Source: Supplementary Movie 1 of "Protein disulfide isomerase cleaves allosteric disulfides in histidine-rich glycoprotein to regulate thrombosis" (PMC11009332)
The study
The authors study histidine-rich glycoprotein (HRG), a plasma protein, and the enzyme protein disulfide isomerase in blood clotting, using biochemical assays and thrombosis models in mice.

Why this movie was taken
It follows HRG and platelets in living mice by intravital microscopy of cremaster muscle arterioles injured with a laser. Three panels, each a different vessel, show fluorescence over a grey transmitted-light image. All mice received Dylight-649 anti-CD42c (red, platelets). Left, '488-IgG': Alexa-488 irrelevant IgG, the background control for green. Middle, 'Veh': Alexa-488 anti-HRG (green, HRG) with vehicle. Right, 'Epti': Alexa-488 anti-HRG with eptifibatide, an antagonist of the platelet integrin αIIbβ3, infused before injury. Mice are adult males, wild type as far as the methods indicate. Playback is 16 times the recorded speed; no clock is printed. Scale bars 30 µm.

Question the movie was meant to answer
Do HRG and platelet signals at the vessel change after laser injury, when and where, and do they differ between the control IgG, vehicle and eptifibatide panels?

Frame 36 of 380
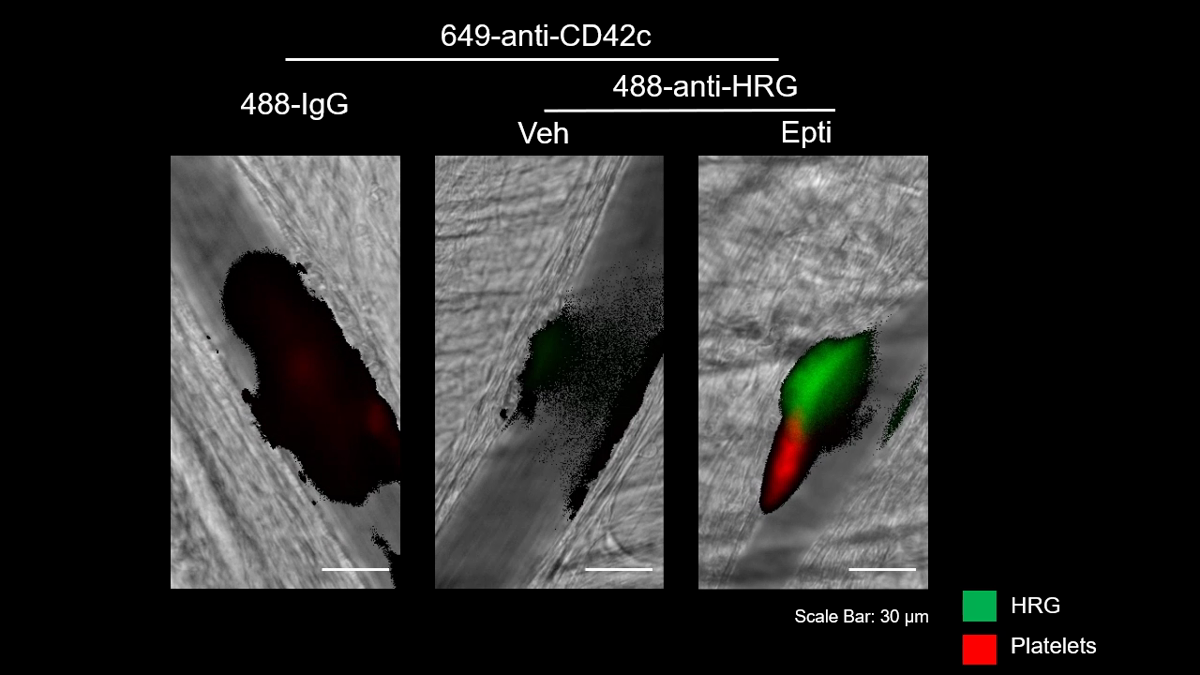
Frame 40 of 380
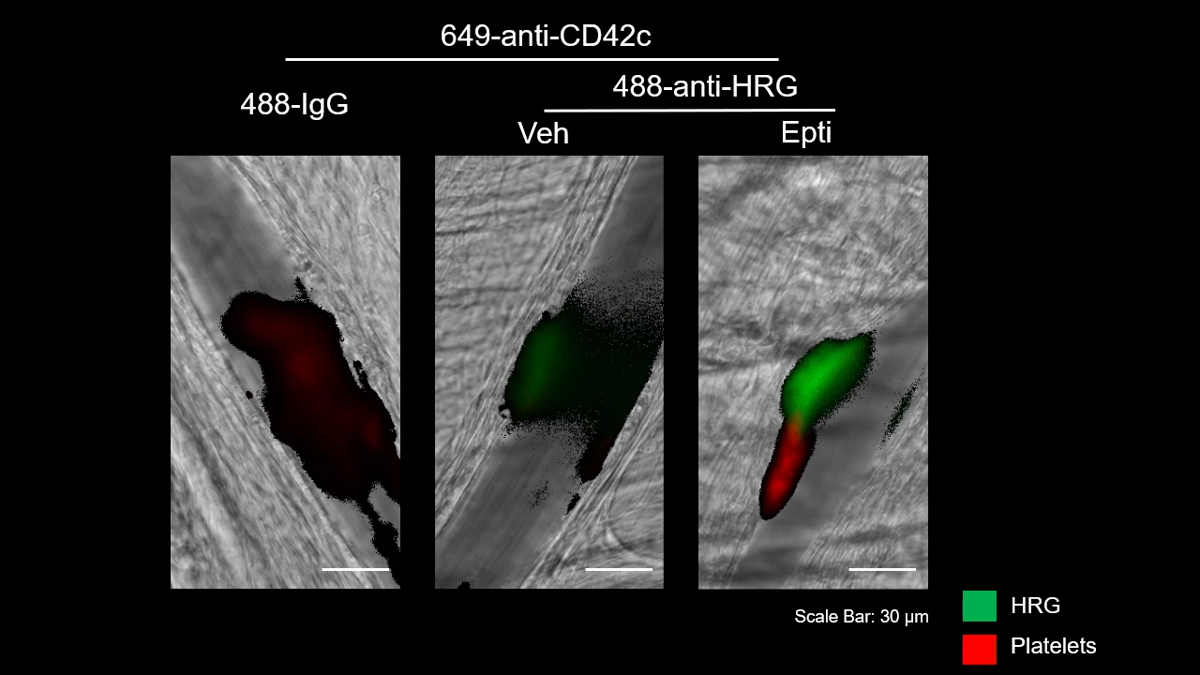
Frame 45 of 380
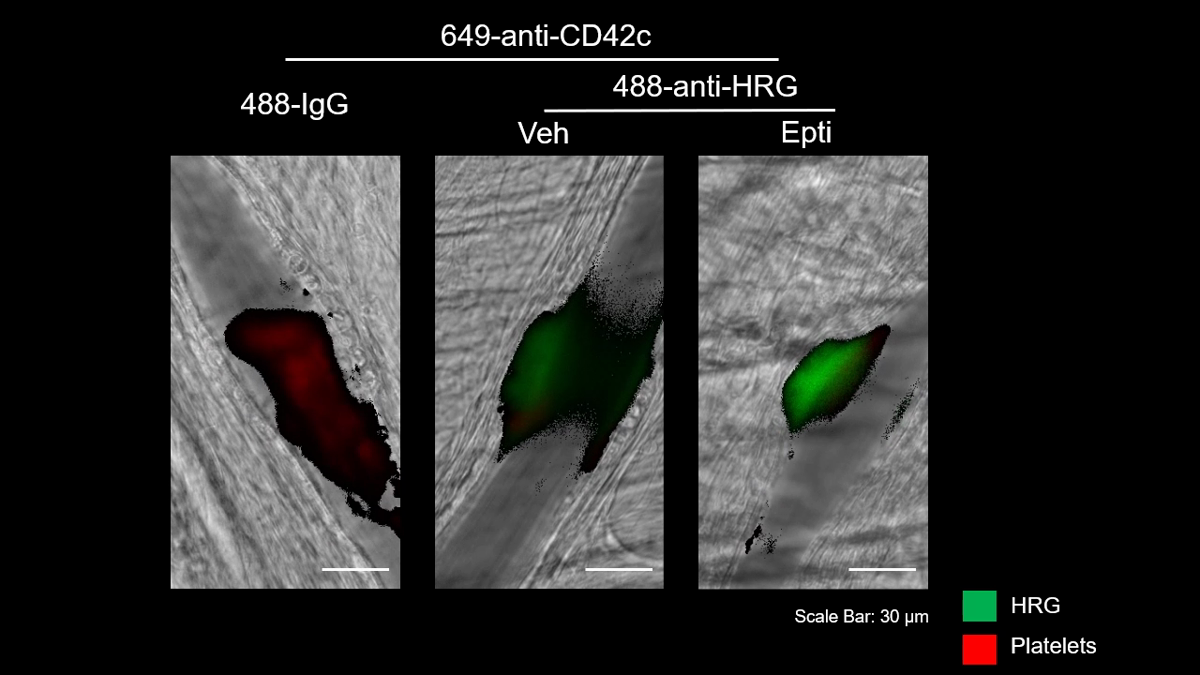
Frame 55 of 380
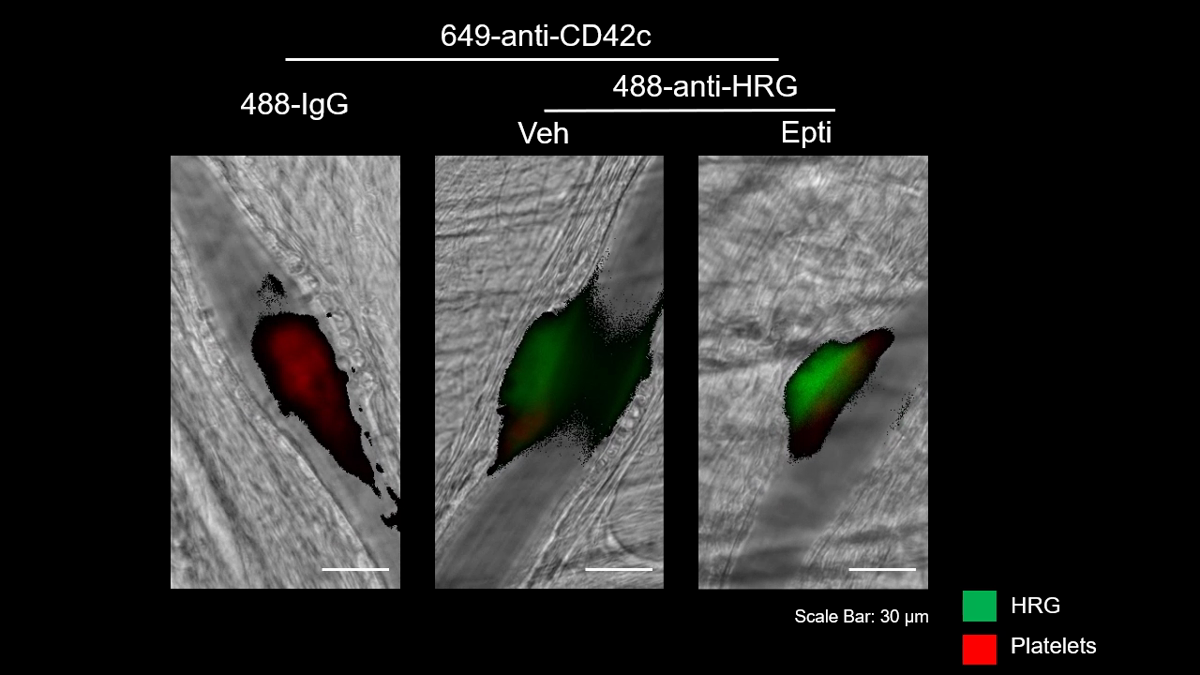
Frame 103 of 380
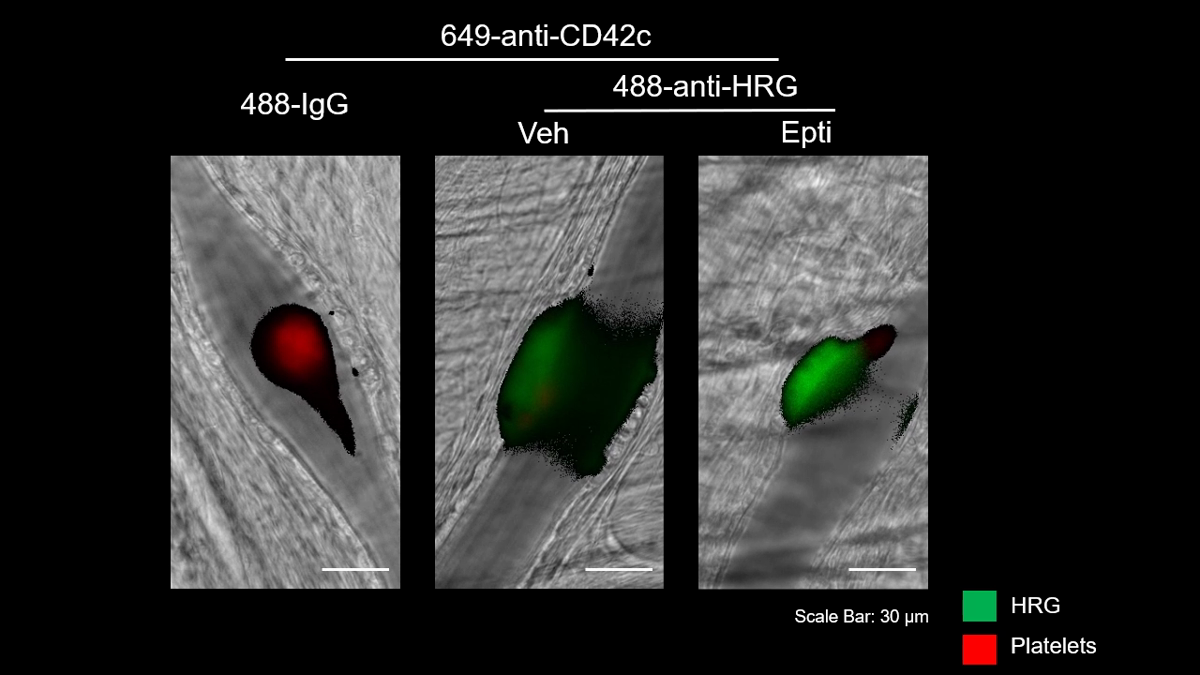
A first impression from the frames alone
A round, HRG-poor body persists inside the HRG deposit where a rounded wall profile appeared at onset. Frames: a small rounded profile appears on the wall when HRG first becomes visible (36-40) and is still glimpsed at the deposit edge at 65-76. From about frame 98 to the end, a dark spot roughly 5 µm across, with HRG around it, sits at the same place. It stays put through thrombus growth, regression and HRG doubling. Inference: it may be a blebbed or dying endothelial or smooth muscle cell, a leukocyte, or the laser lesion itself, with HRG coating its surroundings but not entering it. HRG is known to bind dying cells, so a coated cell corpse is possible. The brightest late HRG lies just beside it, so it may mark the injury centre. The notes do not mention it.

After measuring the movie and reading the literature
HRG-poor spot on the laser-injured arteriole wall
In one laser-injured mouse arteriole, the blood protein HRG coats the vessel wall but stays dimmer over one fixed, cell-sized oval spot near a mark seen at the moment of injury; the movie cannot say whether the spot is an injured cell, the laser lesion or just a gap in the coat.

The identity of this spot could not be tested: there is no depth information, no cell or death label, and transmitted light is hidden under the overlay. What can be said is about structure, in one vessel.

In the vehicle arteriole of Movie 1, HRG coats the injured wall within seconds, but one small area stays dim. A detector given no position finds it as the deepest enclosed hole in the green channel at 7 of 8 times, always within about 1 µm of one point, 17-22% below its lowest rim. I estimate 5 by 8 µm, an oval along the wall. HRG in its centre is about 65% of its surroundings at frame 100 and 77% at frame 360, while the signal there rises more than fourfold. It is HRG-poor, not empty, and it slowly shallows.

The link to the onset is weaker. Nothing rounded is visible before frame 36. In that first fluorescent frame a dark body about 3 µm wide, then a ring or crescent, lies beside the later spot. But the display blacks out the grey image wherever fluorescence passes a threshold, so part of that outline may be a mask edge; by frame 44 its pixels are faintly red, and the paper's red-only panel has a fleck near there. A below-threshold island is nearly lost at frames 42-54, returns at 56, and closes by 96, where the dark spot emerges. The place is roughly continuous; that it is one object is inferred.

The only other untreated HRG vessel, in Movie 2, has a dark zone beside its brightest wall HRG, but with a dip above 5% at only 3 of 8 times. Its wall shows a refractile body after injury, though not at that zone. Other panels lack a stable hole, but many deposits are small, and a few gave transient dips as large in relative terms.

The best reading is ordinary: a damaged wall cell or the lesion takes up space that HRG does not fill (about 45%). A bare patch in a patchy coat is close behind (30%). A leukocyte is less likely because the mark appears in about half a second and never moves, although neutrophils come early in this model. HRG binds dying cells, so a coated corpse is plausible, but untested.

The text read and Figs 4 and 5 do not mention the spot; Fig. 8 and Fig. S7, which also image HRG, were not viewed. My searches returned no paper evidently describing such a body. It is a modest structural detail.

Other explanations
1. Gap or patchiness in the HRG coat with no body (uneven endothelial cover, local heparan sulfate loss at the ablated point): about 30%. For: HRG is patchy in both vehicle vessels, the Movie 2 holes come and go, and the spot shallows. Against: rim on all sides and an onset mark.
2. Leukocyte on the wall: about 10%. For: neutrophils are reported first at laser injury, and size fits. Against: mark present in the first fluorescent frame; no movement to the end.
3. A few platelets excluding antibody: about 7%. For: faint red at frame 44, and a thresholded red fleck near this place in Fig. 4a at 30 s. Against: centre red only 0.5-1.3 at frames 100-120. Later centre red rises to 38 at frame 180, below its ring (52); but red slopes steeply across the spot, so that comparison is not decisive.
4. Absorbing object above the vessel, laser bleaching or a quenching product, or a camera fault: about 8%. A fixed fault is unlikely since nothing is seen there before injury; the rest are untested. Thresholding shapes the early ring but cannot make the graded hole in green.

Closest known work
Nearest opened: the source, PMC11009332 (passages): same vessel, HRG on the wall after injury; does not mention the spot. PMC5372734 (opened at passages): review; HRG binds necrotic and apoptotic cells through heparan sulfate, DNA and other ligands. Makes a coated damaged cell plausible; no laser injury of vessels, no HRG-poor body. PMC8836215 (opened at passages): review; neutrophils reported first at laser injury, rapid activation of targeted endothelial cells. Same injury model; no HRG, no excluded body. PMC10231993, PMC10231982 (search results only): endothelial phosphatidylserine in laser injury. PMC8913794 (search results only): scanning-laser injury model. What is left as new: only the description of one fixed HRG-poor oval in one vessel.

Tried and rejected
A check ran out of memory; repeated in reduced form as checks. Local-minimum tracking in a check was noisy with no result at frame 108, so the hole-filling detector of a check was used. Repeated frames and saturation rejected as causes; drift is small (up to 3 px) but not corrected. Could not test: depth, raw channels, transmitted light under the overlay, cell or death labels. A second bright HRG focus on the opposite wall was not followed.

